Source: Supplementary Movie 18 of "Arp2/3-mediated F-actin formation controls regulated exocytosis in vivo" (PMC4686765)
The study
The authors film regulated secretion in Drosophila larval salivary glands, whose cells hold large granules (3-8 µm across) filled with highly glycosylated mucin cargo. Granules fuse with the apical plasma membrane, which faces the gland lumen. The authors ask what the actin cytoskeleton does in this process, using live markers, drugs and RNAi.

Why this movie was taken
It is part of the knockdown experiments. Arp3 belongs to the Arp2/3 complex, which builds branched actin filaments. Arp3 was knocked down by RNAi in the gland (c135-Gal4 driver, with dicer2 to strengthen the knockdown). The gland also expresses Sgs3-GFP, a fluorescent cargo protein (white), so granules are seen by their contents; membranes and actin are not labelled. Glands from third-instar larvae were dissected and filmed live by confocal microscopy in culture. In the methods, a change in a granule's fluorescence marks its fusion with the apical membrane. Single panel; no control is shown. The printed clock runs from 00:00:00 to 00:08:15 (read as h:min:s, about 8 min). Scale bar 5 µm.

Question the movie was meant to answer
What happens to secretory granules and their cargo over time when Arp3 is reduced?

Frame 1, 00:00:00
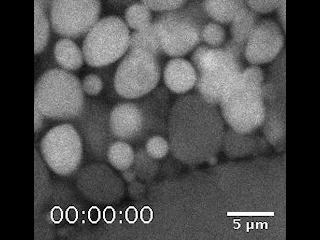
These are secretory cells of the larval salivary gland, packed with mucin granules and bordering a lumen that already holds released glue. Sgs3-GFP reports cargo, so the brightest bodies are probably unfused granules with condensed mucin. The evenly dim region beyond the thin dark line of apical cortex is the lumen, where secreted Sgs3-GFP is more dilute.

Normally, a granule fuses with the apical membrane and opens a pore. In this gland, other work shows that actin and myosin II then assemble around the fused granule and squeeze out its viscous cargo, within about 2 min of actin assembly, while its membrane crumples at the surface (PMC10501449) or, as others describe it, integrates into it (PMC10038153). In a gland without knockdown from the same study, one granule brightens abruptly by about a third, rounds up, gains an actin coat and is squeezed down within about 2.5 min. Knocking down Arp3 tests whether branched actin is needed for this, and at which step: fusion, expulsion or keeping the fused compartment in shape.

Secretion appears to be under way already. Several compartments near the apical surface, one about 6 by 8 µm, are about as dim as the lumen yet still rounded; the smaller ones are slightly dimmer. They are probably fused granules whose cargo has swollen or mixed with luminal fluid without the compartment collapsing, though one frame cannot show how long they have persisted. Deeper in the cell, some bright bodies have lobed, merged outlines, which could mean granule-to-granule fusion or merely overlap in depth.

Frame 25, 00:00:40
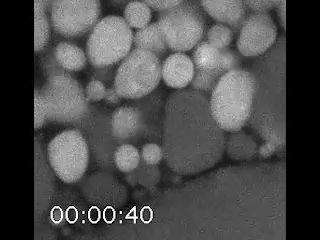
The fused compartments are holding their volume rather than collapsing. The largest dim one, against the apical cortex, stays lumen-like in Sgs3-GFP and widens in section, from roughly 6 by 8 to 6.5 by 9 µm, flattening against its neighbours. That gain, a quarter or so in section, is still what a normal granule shows just after fusion (27% in other work, PMC10501449). A smaller one beside it also persists, and a broad dim area spreads along the cell's flank. Without enough branched actin, the fused membrane probably lacks the scaffold that lets myosin squeeze it shut, so it may stay open to the lumen and swell as fluid or more membrane enters. Many granule outlines beside it change together, but granules elsewhere in the wider view of this gland keep theirs, so this is local displacement or tilt rather than a focal shift of the whole gland.

No clearly tracked bright granule loses its cargo signal abruptly, so there is no clear new fusion here. The lobed bright mass noted earlier separates into a smooth oval granule and smaller neighbours, which favours overlap in depth over one merged granule, although a small bump disappearing from the oval's edge could still be a local merger.

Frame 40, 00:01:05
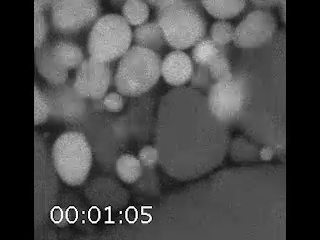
The large fused compartment keeps expanding instead of being squeezed empty. Its section grows gradually to about 7.5 by 10 µm, bulging toward the small bright granules beside it and along the apical cortex, while its Sgs3-GFP stays as dim as the lumen. That match suggests its contents still exchange with luminal fluid. With Arp3 reduced, actomyosin may be unable to resist swelling or shrink the membrane, or further fusions may be adding membrane; no bright granule is seen emptying into it. The neighbouring dim compartment persists without comparable growth and becomes more angular, perhaps from crowding.

The rounded granule deeper in the cell nearly vanishes over about 25 s, but it was already blurred and fades gradually, so it more likely leaves the optical plane than fuses. The large oval granule beside the compartment also blurs and shrinks while other granules come into view, so movement in depth may account for part of the compartment's apparent growth.

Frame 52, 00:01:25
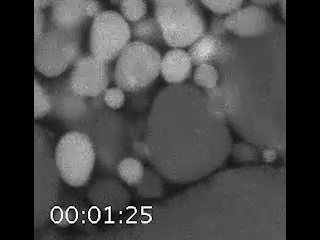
The fused compartments are still enlarging rather than emptying and collapsing. The largest widens steadily to about 9 by 10.5 µm while its Sgs3-GFP stays lumen-like, so cargo has been diluted but the membrane has not been retrieved. The broad dim area on the cell's flank, probably another fused compartment, also spreads toward the granules, and the small dim compartment wedged between the two becomes narrower. That crowding fits soft membranes yielding to swelling or added membrane, as expected if branched actin normally helps actomyosin confine them.

Two granules touching the largest compartment lose signal: the blurred one between the two expanding compartments fades to a faint patch over about 20 s, and a small one on the opposite side shrinks to a dim remnant. Either could be feeding membrane into it by fusion, but no opening is visible, and the gradual fading, while a neighbouring granule sharpens into focus, suits movement out of the optical plane at least as well. Most other bright granules keep their cargo.

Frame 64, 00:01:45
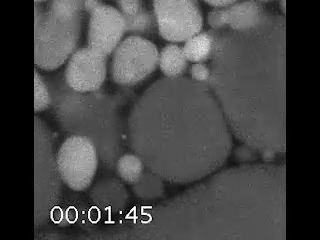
The largest fused compartment is expanding into the cell and rounding up, as a swelling vesicle with little cortical restraint would. Its section reaches roughly 11 by 11.5 µm, while its apical side against the lumen hardly moves. The bright granules on its inner side shift away by somewhat under 1 µm while those nearer the lumen barely move, so it probably pushes its neighbours aside; this is not drift of the whole gland. Its section has more than doubled since the start, yet its Sgs3-GFP has not fallen. A sealed compartment swelling with water alone would have become dimmer, so cargo-bearing luminal fluid probably enters, or membrane and cargo are added together.

The blurred granule between this compartment and the flank one is gone, leaving a thin dark seam of cytoplasm, so at this level the two have not coalesced. The small dim compartment wedged below that seam, at the apical cortex, shrinks to a remnant. It could be emptying and collapsing, or being squeezed out of the plane, as the small bright granule beside it fades too. A small granule across a cytoplasmic gap from the largest compartment shrinks and vanishes over about 15 s, leaving no dim compartment behind, and one on its inner side becomes smaller. Both look more like granules leaving the optical plane than cargo release.

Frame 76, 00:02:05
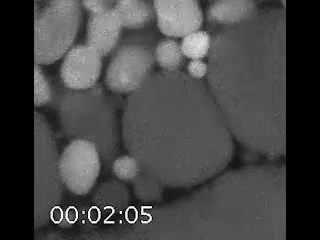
The largest fused compartment is still expanding, to roughly 12 by 12.5-13 µm, and growing deeper into the cell between its granule neighbours, so it becomes pear-shaped. Its Sgs3-GFP stays lumen-like and its apical side holds position, so there is still no sign of squeezing or membrane retrieval there.

The oval granule on its inner side may now be meeting it. Around 00:01:50-00:01:55 the dark cytoplasm between them largely disappears, and the granule then blurs and loses its sharp edge, keeping a brighter patch. Slow loss of viscous mucin into the compartment would look like this, and would supply membrane for growth. However, the granule's far edge blurs too and the round granule beside it dims, so tilting out of the optical plane and overlap in depth are at least as likely. No opening is resolved.

The small dim compartment in the apical corner between the two large ones vanishes by 00:02:05, leaving dark cytoplasm. This is the only dim compartment so far to disappear. It may have collapsed into the surface, so some fused granules might still close, but its large neighbours could equally have pushed it out of view. The seams separating the largest compartment from the flank compartment and the dim area on its other side persist, so those have not coalesced at this level.

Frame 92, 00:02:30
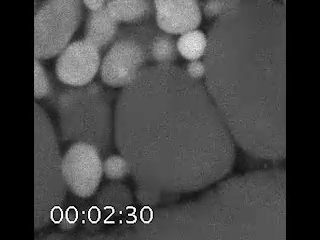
The largest fused compartment keeps expanding, to roughly 13 by 14 µm, now mainly toward the dim compartment beside it and deeper into the cell. The small bright granule at its side is pushed about 1 µm until it abuts the larger oval granule. That oval is itself moving the opposite way, ahead of another large lumen-like compartment that is bulging in from the far side. So two swollen compartments are closing on the dim one between them, and neighbours are displaced locally rather than drifting. The seams to the neighbouring dim compartments thin but persist.

The small dim compartment tucked against its apical base, separate at 00:01:45, is now hard to outline from it. Its Sgs3-GFP stays roughly a tenth lower than the large compartment's, so their contents have not mixed and contact or overlap is more likely than fusion.

The inner oval granule keeps its bright patch and moves away with its neighbours, weakening my earlier suggestion that it was emptying into the compartment. The round granule beside it fades gradually, as if leaving focus. A blurred granule bordering the flank compartment loses most of its signal within about 5 s, leaving lumen-like signal there: possibly fusion, though defocus remains plausible.

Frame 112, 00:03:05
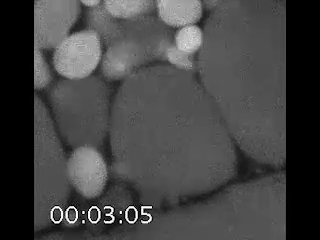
The largest fused compartment is still inflated, but its expansion is slowing: it gains only about 0.5 µm, to roughly 14 by 14.5 µm, mostly toward the neighbouring dim compartment. Swelling may be nearing a balance with membrane tension and crowding, still with no contraction. At its apical base, the dark cortex is interrupted by a narrow, partly lumen-like gap, a candidate opening to the lumen, although no membrane marker confirms it. The small dim compartment beside this gap keeps its lower Sgs3-GFP, so it has still not mixed with the large one, while a rounder one farther along the cortex shrinks, either closing up or leaving the plane. The seam with the flank compartment thins to near invisibility midway, without clear coalescence.

The small granules at its inner corner and side fade gradually over about 30 s, more like leaving focus than fusing. The inner oval granule dims too, while a cytoplasmic seam sharpens beside it, further weakening the idea that it was emptying into the compartment.

By 00:03:05, an irregular mass of concentrated Sgs3-GFP has abruptly appeared between the bright round granule and the compartment, absent 5 s earlier. It could be viscous mucin entering after a fusion, or a deformed granule moving into focus; its fate should help distinguish these.

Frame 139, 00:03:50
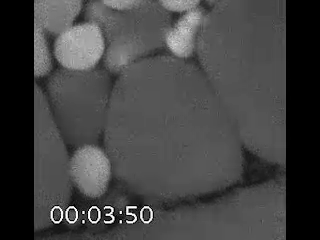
The largest fused compartment keeps swelling, but slowly: it gains about 1 µm in 45 s, to roughly 15 by 15.5-16 µm, with its Sgs3-GFP still lumen-like and no inward squeeze. The neighbouring dim compartment is being pinched into a narrower wedge from both sides, by this compartment and by the large one bulging in opposite. The wedge's Sgs3-GFP is a little lower than either neighbour's, so it does not share their contents freely. The largest compartment now abuts the bright granule at the wedge's apical end, which keeps its cargo, so close contact alone is not causing fusion.

The gap in the apical cortex at its base has largely filled with dark signal by 00:03:50, which weakens it as an opening to the lumen; any pore may be closed or out of the plane. The round dim compartment along the cortex has shrunk to a small remnant.

The irregular cargo mass does not disperse into the compartment. It brightens, rounds up and moves inward with its neighbours behind a clear cytoplasmic seam, so I now favour a granule coming into focus over mucin entering after fusion. Its boundary with the round granule fades as that granule narrows; they could be merging, but opposite movements in depth would look similar.

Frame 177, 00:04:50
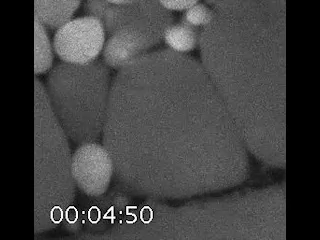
The largest fused compartment is still swelling slowly, by roughly 1 µm in a minute, to about 16 by 16.5 µm, with Sgs3-GFP lumen-like and no squeeze. Its membrane advances deeper into the cell and toward the flank compartment, while its apical side barely moves; the inner granules shift away by about 0.5 µm and the neighbouring wedge narrows slightly. The flank seam remains as a thin continuous line, so the two compartments still have not coalesced here. The candidate opening at its base looks narrower as dark cortex extends along it, so it could be closing or tilting out of the plane, and the evidence for a pore is weaker.

The elongated cargo body resolves by 00:04:20 into two small granules with cytoplasm between them, which argues against the merger I raised earlier. A blurred granule at the compartment's inner corner gradually brightens and enlarges, probably rising into focus. No granule empties abruptly, so no new fusion visibly supplies this growth; fluid inflow or out-of-plane fusions remain possible.

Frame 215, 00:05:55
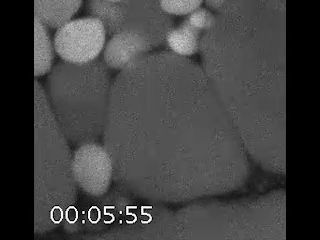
The largest fused compartment has stopped expanding at this level but has not collapsed. It stays at about 16 by 16 µm with lumen-like Sgs3-GFP. Its innermost edge retreats by only about 0.3 µm as the two small granules there shift toward the lumen, and the dim wedge beside it regains a little width. Fluid entry may now be balanced by membrane tension and crowding. The slight retreat is too small to count as squeezing, and blurred granules coming into view nearby suggest a change in depth.

Dark cortex now runs almost unbroken along the compartment's base, further weakening the candidate opening there. A pore may have closed or may lie outside this plane. The seam with the flank compartment is clearer, so the two remain separate.

The granule at the wedge's apical end narrows slightly but keeps its concentrated cargo, despite over a minute against the swollen compartment. The inner-corner granule becomes rounder and more even, as expected if it is still rising into focus. No fusion is visible.

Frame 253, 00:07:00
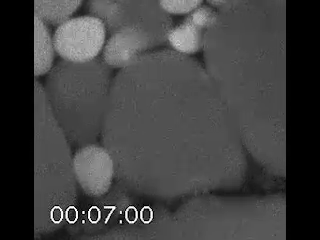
The largest fused compartment stays inflated, at about 16 by 16 µm with lumen-like Sgs3-GFP, so it has now held for over a minute since its growth stopped, without expulsion or collapse. It changes shape more than size: the inner end rounds and advances by up to 0.3 µm, moving the two small granules with it, while the base lifts slightly. That suits a compartment near pressure balance with its surroundings, probably with too little Arp2/3-dependent actin to help shrink it. In the study's companion film of Arp3-knockdown actin, filaments still gather on a large compartment, but only along part of it.

By 00:07:00, partly lumen-like signal interrupts the dark cortex at its base, about 2.5 µm nearer the middle than the earlier candidate gap. This may be a different thin place, or the same one carried along with the cortex; a pore in or near the plane remains possible but unproven. The seams with the flank compartment and the wedge also fade midway, but shallow tilt of the membranes could explain this, and coalescence is not established.

The granule at the wedge's apical end becomes slightly rounder and keeps its cargo, as do the others; no new fusion is visible.

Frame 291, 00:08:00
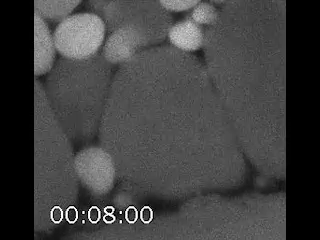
The largest fused compartment remains inflated and dilute, at about 16 by 16 µm with lumen-like Sgs3-GFP, extending the plateau to about two minutes. Its inner end advances about 0.3 µm deeper into the cell together with the inner granules while its base holds position, a small change of shape rather than squeezing. Fluid entry and membrane tension are probably still near balance, with contraction too weak to reduce it.

The flank and wedge seams become clearer again, which argues against the coalescence I left open. At the base, the gap is widest around 00:07:30. By 00:08:00 a thin, faint line of cortex crosses it, while thicker dark cytoplasm fills the part of the base where the first candidate gap lay. The compartment's size does not respond, so these changes cannot be read as a pore opening and closing; tilt of the membrane through the optical plane would explain them.

The two small inner granules enlarge and separate, probably by rising into focus, and faint cargo-containing bodies emerge within the apical cytoplasm. The granule at the wedge's apical end tilts and shrinks slightly in section, with little loss of brightness; this looks like a slow move out of the plane, and no fusion is visible.

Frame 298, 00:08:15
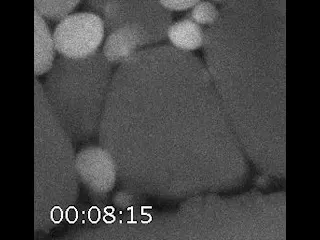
The largest fused compartment ends the movie still inflated, with no visible change over these 15 s. It stays at about 16 by 16 µm with lumen-like Sgs3-GFP, and the seams with the flank compartment and the wedge remain visible. The inner granules keep their cargo. The granule at the wedge's apical end remains bright but is smaller in section and somewhat dimmer than when the compartment first pressed on it, so slow loss of cargo or focus is possible; no abrupt fusion is seen.

Over 8 min its section has grown roughly fivefold, beyond the 3-8 µm of a normal granule and far beyond the 27% that normal granules gain after fusing (PMC10501449). Lipid membranes stretch only a few percent, so fluid entry alone cannot explain true growth on this scale: membrane must also have been added, probably by fusions outside this plane or flow from the apical surface. Some of the increase may reflect local depth. Its Sgs3-GFP hardly fell during this growth, which favours filling from the lumen over dilution of a sealed store.

Diluted cargo with persistent, swollen compartments suggests that Arp3 loss allows fusion and some cargo release but impairs the later squeezing and membrane retrieval. Without labelled actin or a control, this movie alone cannot prove that cause.

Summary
Salivary gland cells store mucin in large granules that fuse with the apical membrane and release it into the lumen. Other work shows that actomyosin then squeezes the cargo out in about 2 min (PMC10501449). In this Arp3-knockdown gland, several compartments near the lumen already hold dilute Sgs3-GFP at 00:00:00, so they are probably fused granules, although no fusion is seen. The largest one fully in view grows from about 6 by 8 µm to about 14 by 14.5 µm by 00:03:05, pushes granules aside and never contracts. The compartments on its two sides also swell, and together with the one opposite it pinches a dimmer compartment into a wedge. Growth then slows, and from 00:05:55 to 00:08:15 it holds at about 16 by 16 µm, perhaps because inflow and membrane tension balance. Thin cytoplasmic seams still separate the compartments. Two small dim compartments at the cortex shrink away (one by 00:02:05, one nearly by 00:03:50), by collapse or by leaving the plane. Bright granules persist deeper in the cell. In the wider view of this gland, granules far from the swelling keep their outlines over the first minutes, so the whole gland did not shift focus, though local depth may add to the growth.

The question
The movie answers partly. Compartments with diluted Sgs3-GFP persist, and the largest swells instead of emptying and collapsing (compare 00:00:00, 00:01:25, 00:03:05 and 00:05:55; the plateau lasts to 00:08:15). In a gland without knockdown from the same study, one granule brightens, rounds up, gains actin and is squeezed down within about 2.5 min. This suggests that with Arp3 reduced, granules can still fuse and their cargo can mix with luminal fluid, while squeezing and membrane retrieval fail. An Arp2-knockdown gland in the study swells in a similar way, which supports a role for the complex. Other work found that Arp3 knockdown mostly causes full collapse or kiss-and-run (PMC10501449), so prolonged swelling may be only one outcome. Here the fusion that formed the compartments preceded the movie, no pore or membrane is resolved, and actin and knockdown strength are not measured, so this movie alone cannot show that Arp3 loss is the cause.

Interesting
First, the largest compartment's section grows about fivefold, whereas normal granules gain 27% after fusing (PMC10501449). Lipid membrane stretches only a few percent, so true growth needs added membrane, from unseen granule fusions or inflow from the apical surface. I am moderately sure. Volume imaging with a membrane marker would show the source.

Second, a cargo-filled granule stays against the swollen compartment from 00:03:50 to 00:08:15 without abruptly emptying, and the seams beside the compartment persist. Fused membrane may lack docking or fusion machinery, or cytoplasm may keep the membranes apart. The granule does shrink by about a quarter in section and dim slightly, so slow cargo loss or movement out of the plane is not excluded. Imaging SNAREs and PI(4,5)P2 would test the cause.

Third, Sgs3-GFP in the largest compartment stays close to the lumen's and hardly falls during growth. A sealed compartment filling with water should have dimmed, so a lasting connection to the lumen is more likely, while the wedge stays slightly dimmer and may be less well connected. I am moderately sure, because the gaps at the base were small and changed without a size change. Luminal dextran entry, photobleaching recovery and osmotic shifts could test this.

